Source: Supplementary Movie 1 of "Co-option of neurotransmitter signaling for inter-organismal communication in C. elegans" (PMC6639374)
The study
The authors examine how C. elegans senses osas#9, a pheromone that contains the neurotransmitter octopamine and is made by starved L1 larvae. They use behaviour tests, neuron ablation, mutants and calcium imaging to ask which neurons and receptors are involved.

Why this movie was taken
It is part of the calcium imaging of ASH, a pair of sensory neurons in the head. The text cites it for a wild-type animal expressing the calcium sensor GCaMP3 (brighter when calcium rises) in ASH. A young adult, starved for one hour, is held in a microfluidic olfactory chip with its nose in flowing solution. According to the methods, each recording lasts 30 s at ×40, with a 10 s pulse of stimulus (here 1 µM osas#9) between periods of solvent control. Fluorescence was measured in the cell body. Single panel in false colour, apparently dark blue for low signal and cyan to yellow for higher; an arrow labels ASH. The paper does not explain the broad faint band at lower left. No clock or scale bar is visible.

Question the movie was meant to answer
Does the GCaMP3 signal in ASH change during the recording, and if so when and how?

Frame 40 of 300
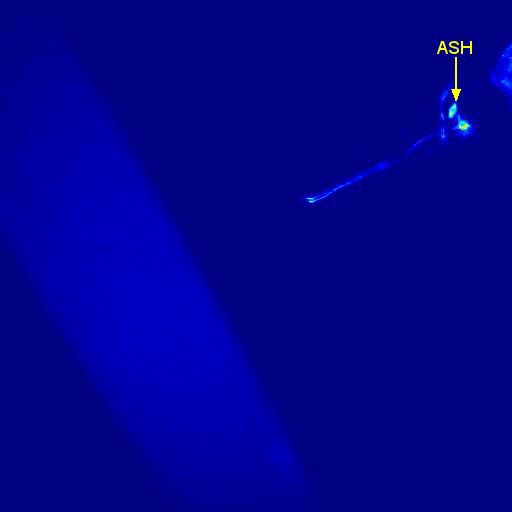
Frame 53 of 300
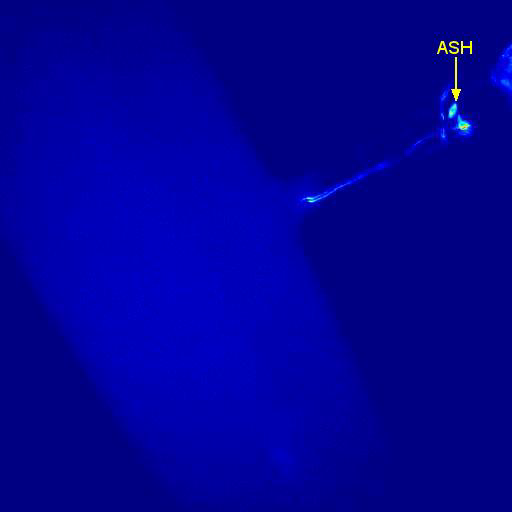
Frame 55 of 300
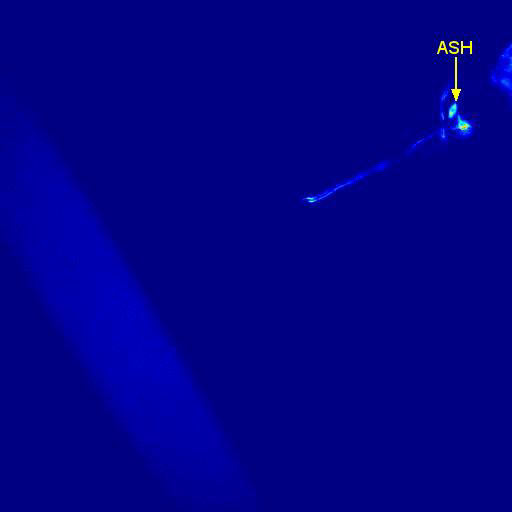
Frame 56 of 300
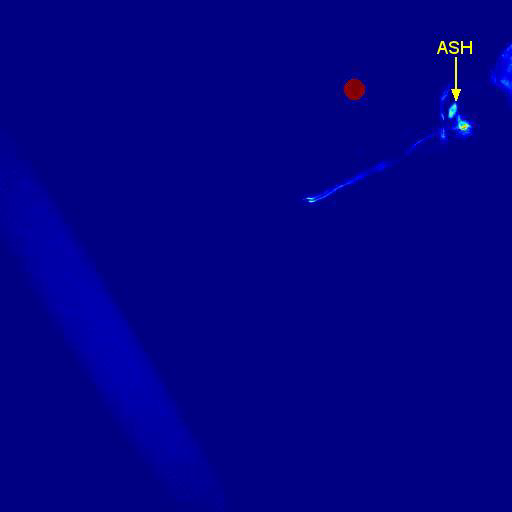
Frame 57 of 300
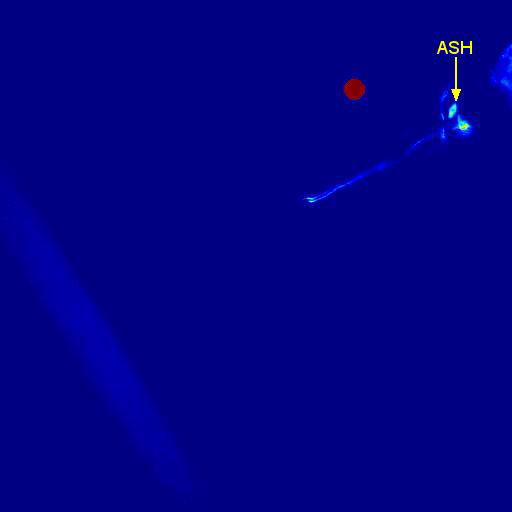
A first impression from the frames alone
The neighbouring cell dims as ASH starts to respond and never recovers. In the frames, the neighbouring soma is brighter through frame 60, is dimmer by frames 69-77, and stays at that lower level to frame 300. The earlier notes put the drop at about 12-15% for the soma and 35-40% for one nose prong. The drop is step-like and does not continue as a steady slope, so ordinary bleaching fits poorly. ASH returns to about its starting level, so a simple loss of light fits only if ASH did not fully recover. Inference: this may be another sensor-expressing amphid neuron (ASI if the sra-6 promoter was used) whose calcium falls when osas#9 arrives, giving opposite responses in two neurons and a persistent state change in one. If it is instead the contralateral ASH, the failure to respond would be a striking left-right asymmetry. A small focus shift at the flow switch is the main ordinary explanation, and the lack of recovery favours it.

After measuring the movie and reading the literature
Neighbouring cell dims as worm's head shifts
In one recording of one worm, a second glowing nerve cell beside ASH fades by about 13% after the flow switch and does not recover, but the tissue around it shifts a few tenths of a second earlier, so a small tilt or focus change is a somewhat likelier cause than a real drop in the cell's calcium.

What is missing comes first. There is one animal, one recording and one switch, no calcium-insensitive marker, no focal stack and no second movie. The cause of the dimming cannot be proved here.

The dimming itself is real in the pixels (1 of 1 neighbouring somata). The unlabelled soma beside ASH is steady for about 5 s, then loses light from about frame 60-64 with a time constant near 1.5 s, ending 13% below baseline without recovery. One nose prong loses 33%, starting around frame 55-58, before the soma. ASH, measured the same way, almost triples and returns to within 4%. "Step" is slightly wrong: there is a slow tail.

The head moves at about the same time. The neighbour shifts from frames 55.8-56.0 and a separate bright body at the right edge from 56.6-57.4, in the same direction. Fits put this 4-8 frames before the soma dims, and half-times agree. The downward shift never reverses, while ASH ends where it began. The neighbour's pattern also changes for good: its lower part loses almost nothing, its upper part a fifth, and late frames match each other but not early ones. A slight roll or tilt would produce all this, but the depth change is inferred.

Several results speak against it. After the stimulus, brightness does not follow the y position at all, and a partial sideways return brings no light back. The right-edge body's vertical shift crosses 3 SD no earlier than the dimming. The in-plane shift ends before the dimming, and added blur explains little. I lowered movement from 65% to about 55%. A real calcium fall stands at about 32%: a prong fading before its soma would suit a sensory response. Bleaching and band light fit poorly.

The sensor is driven by sra-6, described elsewhere as ASH plus ASI. The cell could be ASI or the other ASH; I cannot name it. A silent second ASH would sit badly with the report that the pair respond alike to NaCl.

In the figures I opened, the paper plots ASH and AWA only. It does show a small, recovering osas#9-evoked fall in AWA given tyra-2 artificially, and ASH-driven suppression of ASI is known for nutrients. What would be new, if real, is a lasting fall in a second unmodified cell. The authors' raw stacks, both somata, with tyra-2 mutants and solvent switches, would settle it.

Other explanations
(1) Real calcium fall in ASI or another sra-6-expressing cell, about 32%. Needs an inert marker and repeats; neither available. For: flat baseline, smooth exponential, dimming begins a few frames before or with ASH's rise, a nose prong fades first and then the soma (cilium before soma is a plausible order), no brightness change with later x recovery; the sensor is sra-6p::GCaMP3, and sra-6 is described as ASH plus ASI; the same lab plots an osas#9-evoked fall in AWA carrying ectopic tyra-2. Against: movement comes first, shape changes, no rebound for 14 s after removal, ectopic-AWA fall is smaller (about 5%) and recovers; the neighbour is at least as bright at rest as ASH. (2) Contralateral ASH that fails to respond, about 3%. Similar distance along the axis and a blurrier look suit its identity, but a 2021 paper states ASHL and ASHR respond identically to NaCl and are electrically coupled. Identity is undetermined. (3) Bleaching, about 5%: a flat baseline followed by a sharp start does not fit the fast phase; it may add to the late slope. (4) Lost light from the channel band, under 3%: the band returns to its old level without recovery. Remainder: other or mixed.

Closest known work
Nearest opened: PMC5931959: same kyEx2865 sra-6p::GCaMP3 array, which also carries ofm-1::gfp; ASH activation suppresses ASI's response to nutrients. Differs: ASI imaged separately, suppression of an evoked rise, no lasting baseline fall, no osas#9. Within the source paper PMC6639374 (opened), Fig. 5d shows a transient osas#9-evoked fall in AWA carrying ectopic tyra-2. PMC10050701 (opened): ASH excites RIM, which inhibits ADL through tyramine/TYRA-3; other cell and stimulus. PMC8429449 (opened): says ASHL and ASHR respond alike to NaCl. PMC12303587 (opened): osas#9 behaviour, ADF imaged with food extract. Guo et al. 2015 on reciprocal ASH-ASI inhibition is cited in a check but was not found in search or read. Left as new, only if real: a lasting fall in an untransformed second sra-6 cell to osas#9.

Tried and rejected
Bleaching for the fast phase (flat baseline). Band light (band returns, cell does not). Pure in-plane sliding out of a fixed region (best-shift scaling still gives 0.86-0.88). Simple Gaussian blur (little gain). Tracking brightness against position after the switch: came out against a simple position-brightness link. Right-edge body as a brightness reference: wanders 0.89-1.07 and is cut by the frame edge, so only its motion was used; its identity (ofm-1::gfp cell or other) is not settled. ASH's fitted position during its glow is unreliable (shape and saturation change), so only pre and late positions were used. Upper-strand cuts at (198,320) and (190,332) are mixed with ASH's dendrite (rise to 2-3x), so not used.

